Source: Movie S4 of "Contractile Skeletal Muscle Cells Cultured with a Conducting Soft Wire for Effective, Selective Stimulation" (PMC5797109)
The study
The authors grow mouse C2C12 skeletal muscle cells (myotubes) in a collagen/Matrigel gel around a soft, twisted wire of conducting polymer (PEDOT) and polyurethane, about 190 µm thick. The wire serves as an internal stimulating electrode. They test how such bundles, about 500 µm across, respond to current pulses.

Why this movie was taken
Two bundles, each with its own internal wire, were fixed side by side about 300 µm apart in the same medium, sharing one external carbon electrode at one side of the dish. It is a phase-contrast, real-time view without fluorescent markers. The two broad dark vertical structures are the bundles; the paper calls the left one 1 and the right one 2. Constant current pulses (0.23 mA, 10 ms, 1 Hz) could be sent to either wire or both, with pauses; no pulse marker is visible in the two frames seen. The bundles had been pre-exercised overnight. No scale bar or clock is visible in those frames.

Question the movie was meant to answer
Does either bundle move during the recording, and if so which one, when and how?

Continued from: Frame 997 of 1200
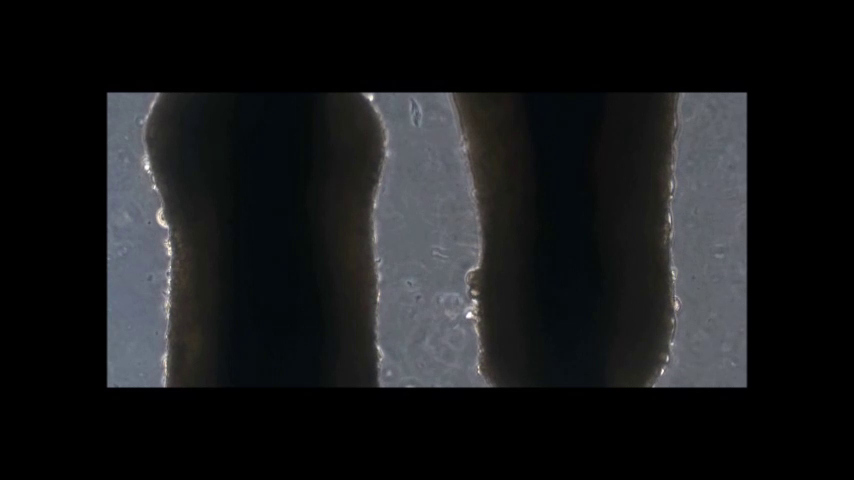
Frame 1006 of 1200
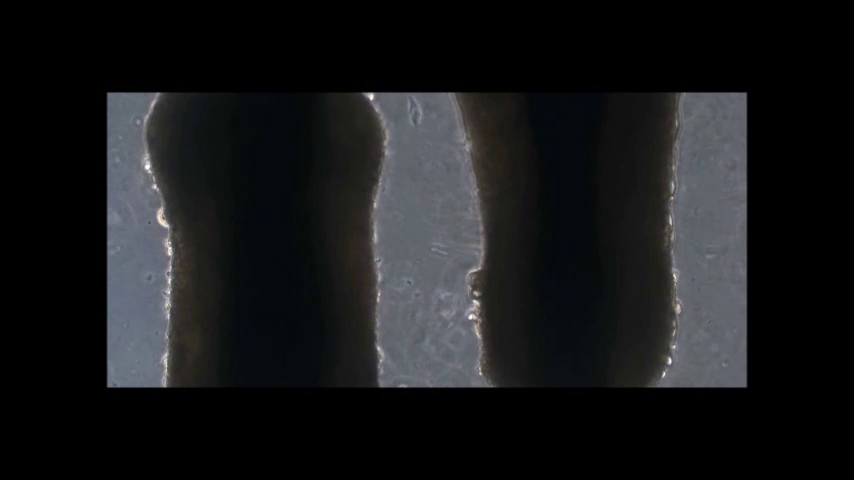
Both muscles relax, completing their shared twitch. Bundle 2's inner margin and knob are still pulled toward bundle 1 at frame 1001; by frame 1003 most of the recoil is over, and by frame 1006 the margin is at rest. The outer surface cells return the same way. Bundle 1 finishes its smaller recoil over the same frames, its outer margin coming back in from the bulge.

Pull and release together take about 10 frames, roughly 0.4 s if 27 frames make one second, plausible for one skeletal twitch followed by calcium reuptake and too short for a fused contraction. No resolvable shortening of the inner margin remains in bundle 2, so the gel and wire restore its resting form well before the next pulse. With both muscles active, this twitch does not test selectivity; the earlier solo trains do.

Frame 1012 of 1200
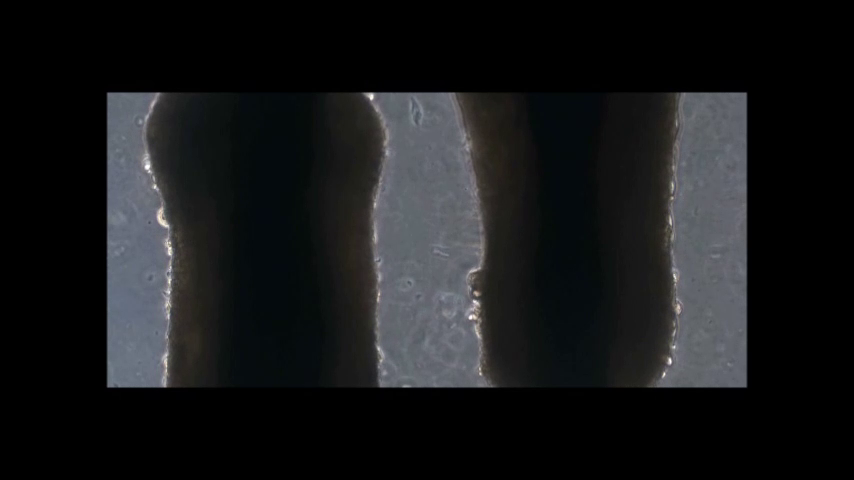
Both muscles stay relaxed after their shared twitch. Bundle 2's knob and inner margin hold their recoiled positions from frame 1006 to 1012, with no second pull, so calcium has probably returned to the sarcoplasmic reticulum and force has fallen to its resting level. Bundle 1's margins are back at rest too, with no late or repeated response.

The quiet fits a pause between single twitches: about 17 frames have passed since the pull began near frame 995, and at about 27 frames per cycle the next would start only near frame 1022.

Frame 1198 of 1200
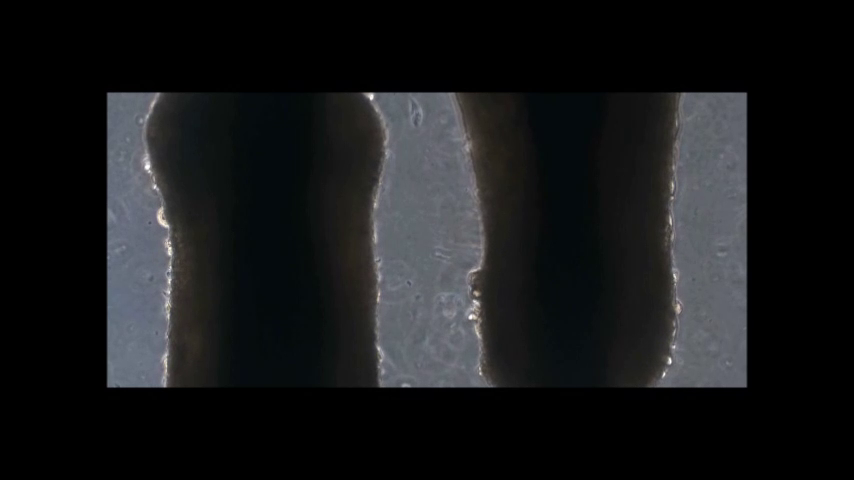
The two muscles twitch together seven more times and are at rest as the recording ends. Joint contractions start near frames 1023, 1051, 1077, 1103, 1131, 1157 and 1185, about 27 frames apart, and both bundles recoil after each; the last is over by about frame 1195. At frame 1198 neither carries resolvable lasting shortening.

Bundle 1's outer bulge stays near 4 µm, as large as in its solo train, so its myotubes show no sign of fatigue over about twenty twitches. Bundle 2's largest swings remain about one and a half times its solo ones (assuming 500 µm bundles). The apparent differences between bundle 2's twitches may partly be peaks that fell between frames.

Together the three periods answer the selectivity question. Bundle 1 contracted alone, then bundle 2 alone, then both, and in each solo train the neighbour stayed still although it could contract. A weak neighbour therefore cannot explain the silence; the most likely reason is that current near one wire leaves the other bundle's myotubes below threshold. The recording ends before the next pulse would be due, so it does not show whether this train had stopped.

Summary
Both bundles twitch, in three separate periods. Bundle 1's myotubes contract alone ten times (about frames 51 to 295), bundle 2's alone ten times (about 427 to 671), and then both together ten times (about 939 to 1185), after one lead-in twitch of bundle 1 at frame 915. Quiet pauses of about 5 and 9 cycles separate the periods. Twitches come about every 27 frames, or one second at ordinary video speed; another movie of the study with a stated 1 Hz pulse shows nearly the same spacing. Each pulse probably depolarises the myotubes, releases calcium and lets myosin pull; in other C2C12 cultures both calcium rises and contractions follow 1 Hz pulses (PMC3534077). Calcium reuptake and the elastic gel and wire then restore the resting form.

Both muscles shorten along their length by roughly 1 to 2%. Bundle 1 bulges on its outer side by about 4 µm; bundle 2 swings toward bundle 1 by about 6 µm alone and up to about 9 to 11 µm in the joint train (assuming 500 µm bundles).

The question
The movie answers it clearly: bundle 1 moves first, bundle 2 second, both last. In each solo train the other bundle stays within a small fraction of a micrometre, and at frame 915 bundle 1 again twitches without bundle 2. Because each bundle contracts well in its own turn, the silent neighbour is not simply unresponsive. The best reading is that current near one wire, at the strength used, stays below threshold in a bundle about 300 µm away, even with a shared medium and external electrode. The movie has no pulse marker, so which wire was driven is inferred from the order, the regular rhythm and the abrupt starts and stops. It does not show how much more current would spill over, and weak activation too deep to move the margin is not excluded.

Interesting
1. Bundle 2 moves about one and a half times further in the joint train than alone, while bundle 1 moves the same amount in both. The first joint twitch is already larger, after a rest of about 10 seconds, so gradual potentiation is an unlikely cause. Current from wire 1, too weak alone, may add to that of wire 2 and recruit more myotubes, or wire 2 may simply have carried more current. I am confident of the difference but not of the cause. Recording both currents and varying wire 1's current while wire 2's is fixed would test it.

2. The bundles deform differently. Bundle 1 bulges on its outer side with little sideways swing, whereas bundle 2 swings as a whole and widens slightly over its upper and middle part. The widening fits shortening at nearly constant volume (PMC5999145); the swing may come from myotubes lying unevenly around the wire or from unequal mounts. I am confident of the movements and unsure of the reason. Sections stained for sarcomeric actinin, and rotating a bundle in its mount, would test it.

3. Bundle 2's solo twitches stay up longer than bundle 1's (roughly 0.25 against 0.15 s at half height), and in the joint train it peaks and relaxes slightly later. Its calcium may be cleared more slowly, its gel or mount may return more slowly, or its pulse may arrive later. Confidence is moderate, since a twitch spans only a few frames. High-speed imaging of calcium and margins in both bundles would separate these.

